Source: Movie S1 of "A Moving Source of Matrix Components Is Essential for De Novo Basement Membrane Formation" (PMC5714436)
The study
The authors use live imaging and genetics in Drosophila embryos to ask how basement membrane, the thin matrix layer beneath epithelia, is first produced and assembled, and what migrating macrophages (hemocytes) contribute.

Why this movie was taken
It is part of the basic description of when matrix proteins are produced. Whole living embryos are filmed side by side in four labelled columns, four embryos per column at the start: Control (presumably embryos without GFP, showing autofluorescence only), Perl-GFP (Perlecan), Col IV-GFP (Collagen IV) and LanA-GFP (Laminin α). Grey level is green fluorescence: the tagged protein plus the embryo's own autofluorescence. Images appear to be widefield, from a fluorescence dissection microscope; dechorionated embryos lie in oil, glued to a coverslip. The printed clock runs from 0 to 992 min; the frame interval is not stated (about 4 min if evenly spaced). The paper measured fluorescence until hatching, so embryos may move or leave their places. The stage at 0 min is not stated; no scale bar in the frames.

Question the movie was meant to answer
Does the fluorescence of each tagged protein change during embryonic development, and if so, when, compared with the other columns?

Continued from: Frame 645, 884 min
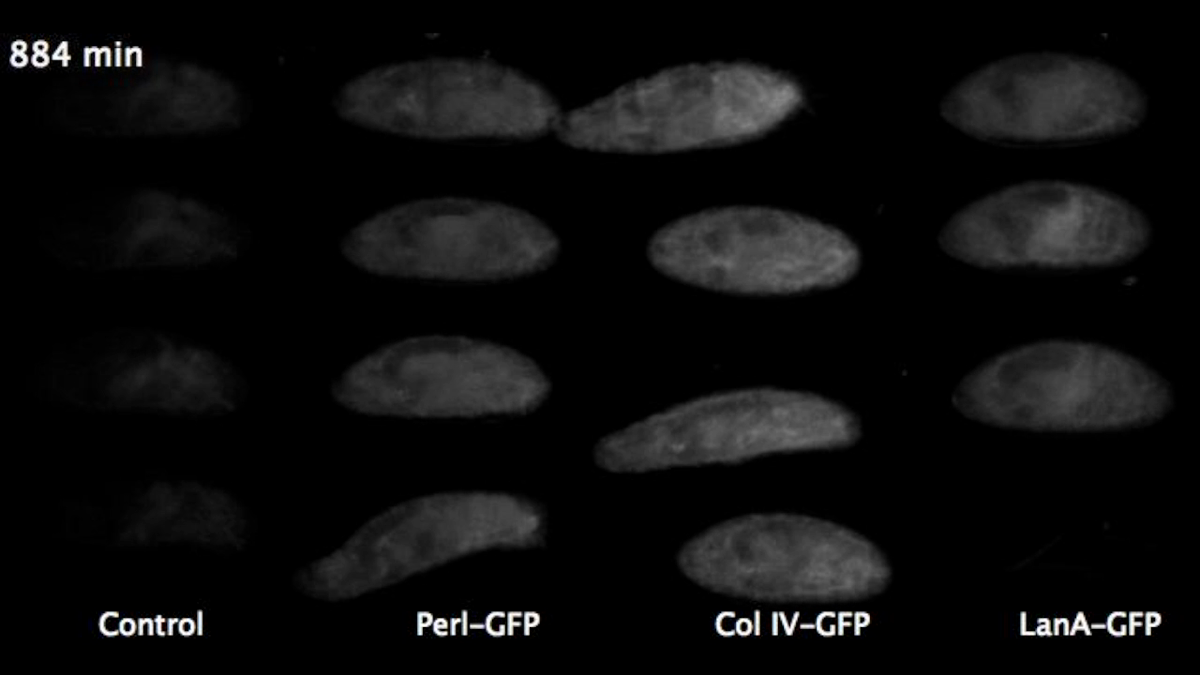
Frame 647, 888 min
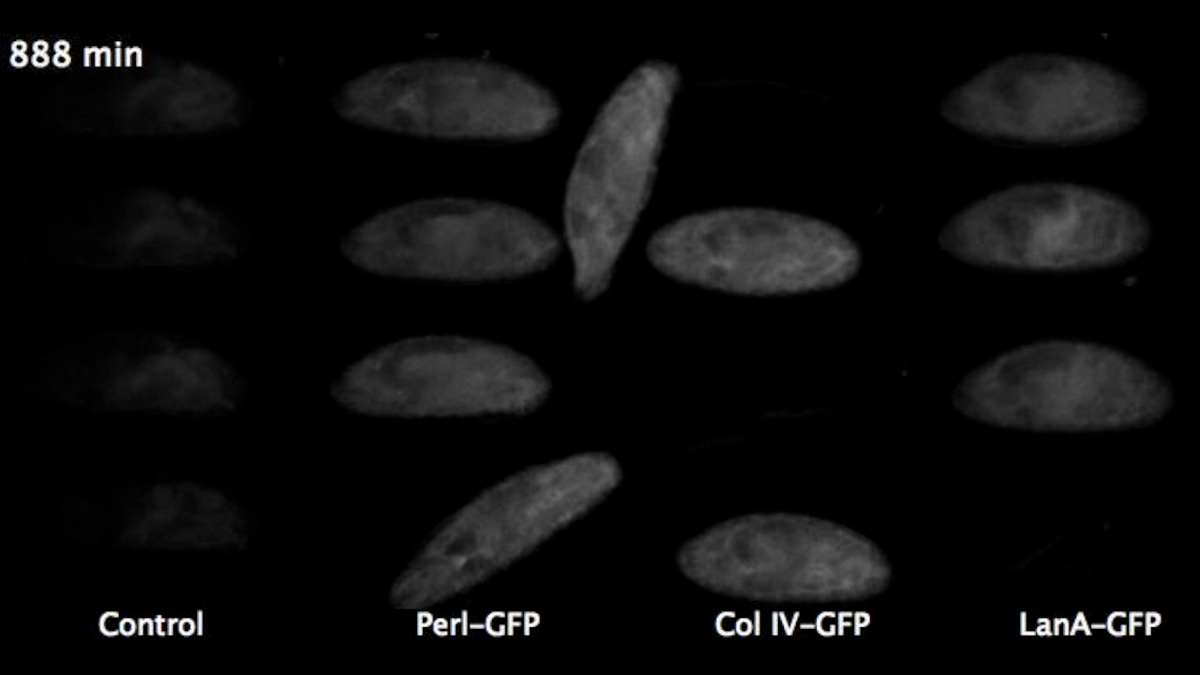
The hatching animals have come free of their eggs in about four minutes and are now moving as larvae. Both Collagen IV egg sites are empty except for faint thin traces, probably the shed vitelline membranes. One larva lies across the gap beside the Perlecan column, probably the first Collagen IV animal, having turned. A second straight larva lies across the fourth Perlecan site. It could be the fourth Perlecan animal, but it is brighter than that animal was, and it lies one body length ahead of the third Collagen IV larva, which was pointing that way; more likely the third Collagen IV larva has crawled here and the Perlecan larva has left the field. Body-wall muscle waves probably drive this abrupt change from slow emergence to free movement.

The first Collagen IV larva keeps its signal throughout the body, with darker internal patches and the same mean brightness as at 884 min, supporting tissue-held protein. Its signal is more even, most likely because its body stretched and turned.

In the unhatched second Laminin α animal, the gut block narrows into a curve, so its gut is still being moved. The other embryos hold their signal, with Collagen IV head patches unchanged.

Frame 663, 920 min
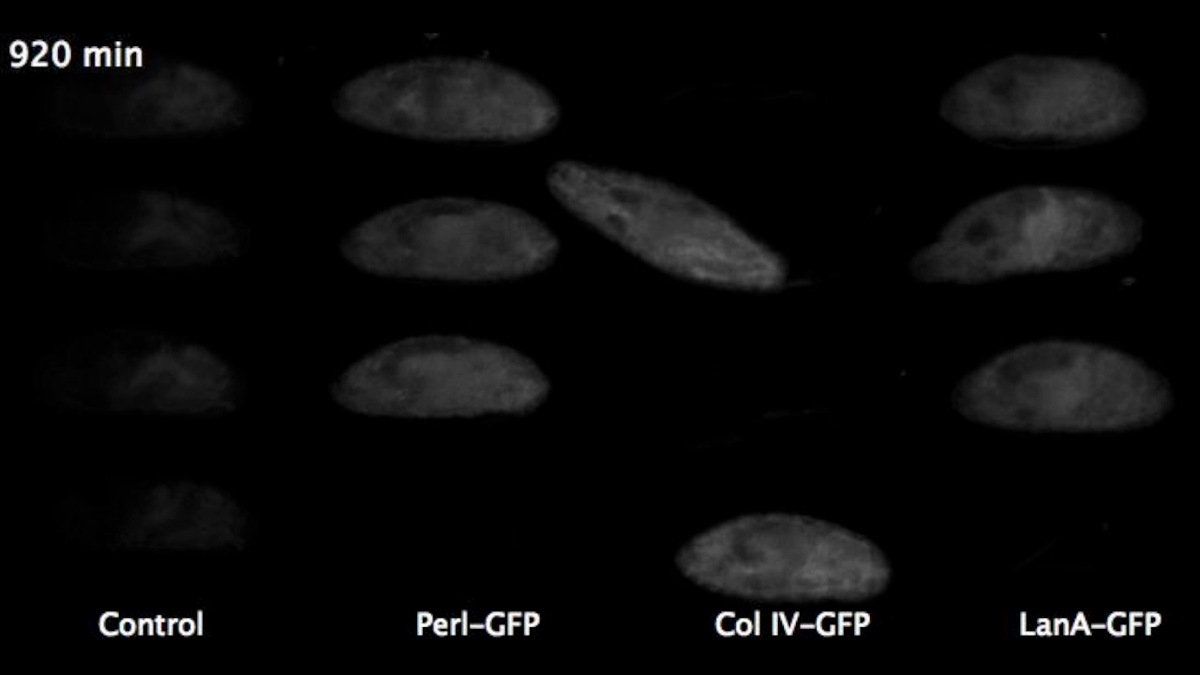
Two more animals are hatching, at very different speeds. The second Laminin α animal has its head end out by 908 min but is still only partly out at 920 min, its leading end narrowed, perhaps because the tear in the vitelline membrane grips it. The second Collagen IV animal, whose dark head patches shifted beforehand, is still enclosed at 916 min and lies out as a slender larva four minutes later, a faint trace of probable membrane behind its tail. Such bursts fit body-wall muscle pushing until the membrane gives way.

The emerging Laminin α animal still has its bright gut band while neighbours with weaker gut contrast remain enclosed, so the remaining yolk signal does not predict hatching order.

The last of the earlier larvae, probably the first Collagen IV animal, crawls past the fourth Collagen IV embryo at 892 min and has left by 896 min. The new Collagen IV larva keeps its signal throughout its body. Enclosed Perlecan and Collagen IV animals drift down only slightly, while the enclosed Laminin α animals lose about another tenth, so nothing here suggests renewed net matrix accumulation.

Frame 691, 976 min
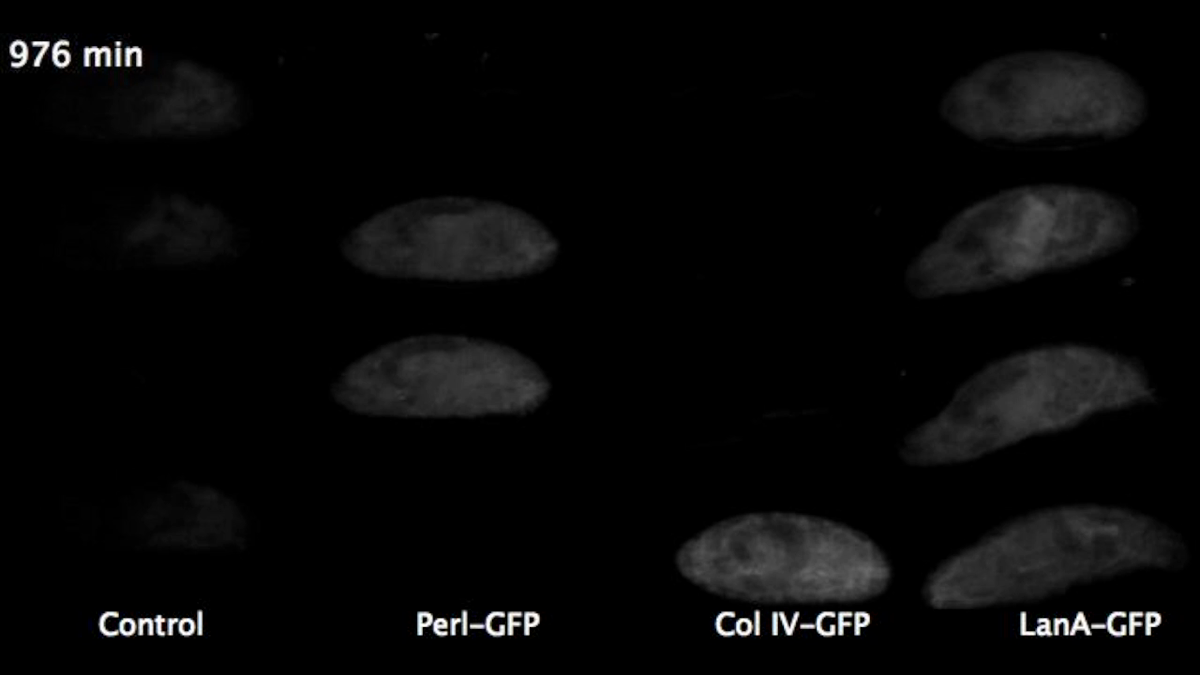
Hatching spreads to every column, including the controls: the third control is caught crawling forward off its site at 944 min and has gone by 948 min. The first Perlecan animal begins pushing out headfirst at 944 min, is still partly out at 956 min and is free by 960 min, when a larva lies beside the column; at 964 min probably the same one crosses the empty fourth Perlecan site. The second Collagen IV larva turns beside the Perlecan column and is gone by 936 min.

The third Laminin α animal starts emerging by 960 min and is largely extended by 976 min. The second lunges forward at 924 min, slips back by 928 min and then advances only slightly, over an hour after its head came out. Muscle pushing therefore does not always free the animal quickly; the membrane tear, glue or weak contractions may be holding it. A larva now lies at the vacant fourth Laminin α site, perhaps its original occupant returned, but identity is uncertain.

Enclosed Perlecan, Collagen IV and Laminin α animals stay within about a tenth of their earlier signal, so no new accumulation precedes hatching. Hatching in all three tagged columns shows that the tagged proteins do not block development to this point.

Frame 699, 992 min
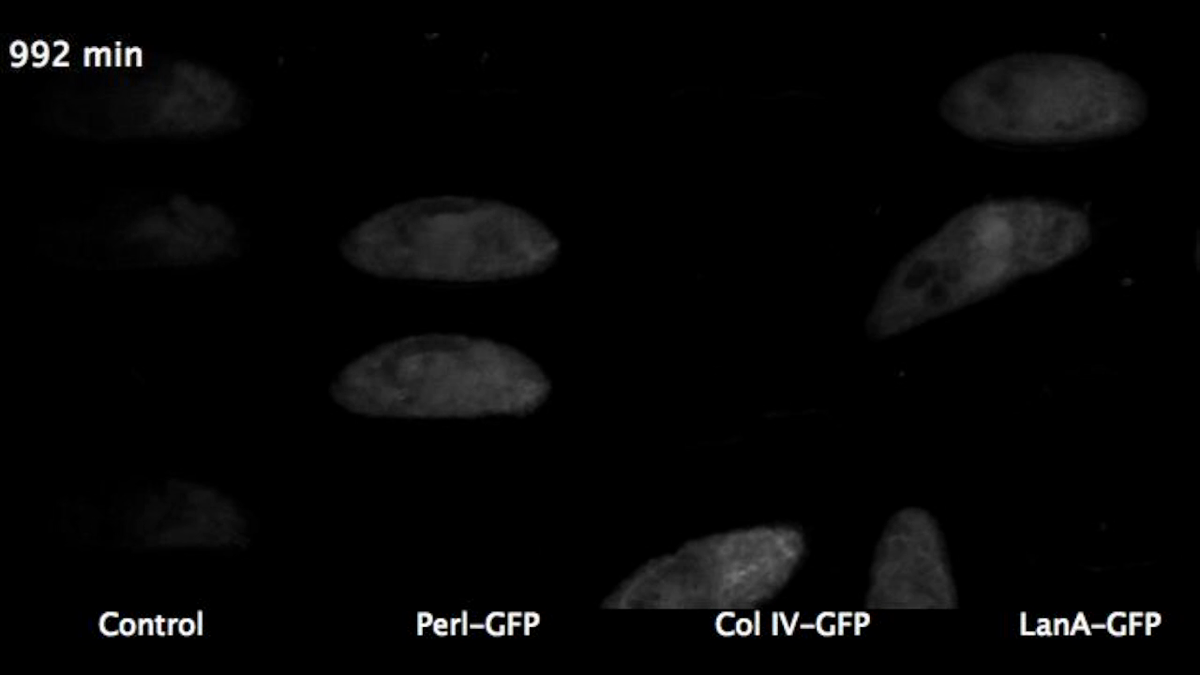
The last Collagen IV animal is hatching, emptying that column, while Laminin α animals also break free. The Collagen IV animal pushes out headfirst by 980 min and by 992 min has slid forward, its head beyond the field and its rear off the end of its site. The third Laminin α animal leaves its place between 980 and 984 min, and larvae then cross one another, so their identities become uncertain. The second Laminin α animal, held partly out since 908 min, finally shifts its whole body forward after 988 min. Whatever restrained it is giving way; muscle pushing is probably freeing it. Dark rounded areas ahead of its gut may be brain lobes or other organs exposed by stretching.

The Collagen IV larva remains the brightest, and its streaked rear resembles the streaks already present in enclosed animals, so it is probably matrix around rear organs, not new protein. Three controls, two Perlecan animals and the first Laminin α animal stay enclosed with little change in signal. The final pattern supports early Laminin α, then Collagen IV, then Perlecan accumulation, with Laminin α levelling and slowly falling while the other two reach a plateau before hatching. Whole-body fluorescence cannot show matrix assembly or which cells supply it.

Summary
Drosophila embryos secrete Laminin, Collagen IV and Perlecan as their organs form, and each tagged protein accumulates while production exceeds loss. At 0 min Laminin α was already visible throughout the body, Collagen IV only just, and Perlecan not at all. Laminin α kept rising, roughly doubling by 620 min, then levelled off and fell by about a tenth between 744 and 868 min. Collagen IV spread visibly from about 60–90 min, rose steeply, passed Laminin α in brightness after about 500 min and flattened by about 744 min. Perlecan left background between about 140 and 200 min, showed whole bodies from about 308 min and flattened with Collagen IV.

Meanwhile yolk autofluorescence showed the midgut dividing into chambers by 124 min and bending into loops by 248–372 min, probably stages 14–15 through 17. From about 620 min shifting organs suggested muscle contraction. Hatching of the filmed embryos began at 764–772 min, and by 992 min all four Collagen IV, three Laminin α, two Perlecan and one control animal had left or were leaving their egg sites. Larvae kept their signal, so the tagged proteins were held in their tissues.

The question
Yes: each protein's fluorescence changes, in the order Laminin α, Collagen IV, Perlecan. Laminin α leads at 0 min; Collagen IV rises next and Perlecan follows roughly one to two hours later. All three then rise together until about 620 min; Laminin α stops first, and the other two slow and reach a plateau by about 744 min. Control bodies stay dark throughout most of this time, and their small late rise, mostly at the tail, is far too weak to explain the gains.

The movie answers the order clearly but the rest only partly. Laminin onset precedes the movie, the dark display floor may delay the apparent Perlecan onset, and levels cannot be compared between different tags. The late Laminin decline is small and could include bleaching. Embryos also differ in age by up to an hour or more, and hatching distorts brightness. Assembly and source cells, including hemocytes, are not shown.

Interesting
1. Laminin α stops rising at about 620 min, while Collagen IV and Perlecan still increase until about 744 min, and then falls slowly while they hold. Embryos may turn down Laminin synthesis first. In other work embryonic Collagen IV and Perlecan have half-lives of about 7–10 h (PMC10411871), so their plateau probably needs continuing synthesis; a tenth lost in two hours would suit Laminin with a half-life of half a day or more even if synthesis had stopped. I am confident of the early levelling, less of the cause of the decline. Photoconvertible Laminin, transcript measurements and yolk-subtracted quantification would separate synthesis from loss.

2. Collagen IV embryos keep dark patches in the head (372–888 min) that shift before hatching. These are probably cell-dense organs, such as brain lobes or pharynx, with matrix mainly at their surfaces. I am fairly sure they are organs but unsure which. Confocal imaging with neural and muscle markers would identify them.

3. Hatching speed varies greatly: the second Collagen IV animal came out within about four minutes, whereas the second Laminin α animal was partly out from 908 min until after 988 min, lunging and slipping back at 924–928 min. Another Laminin α animal, the fourth, came out in about eight minutes. Weak muscle, a small membrane tear or glue could explain the delay; a Laminin tag effect is only a guess. Filming many unglued tagged and untagged siblings, with muscle calcium imaging, would test it.

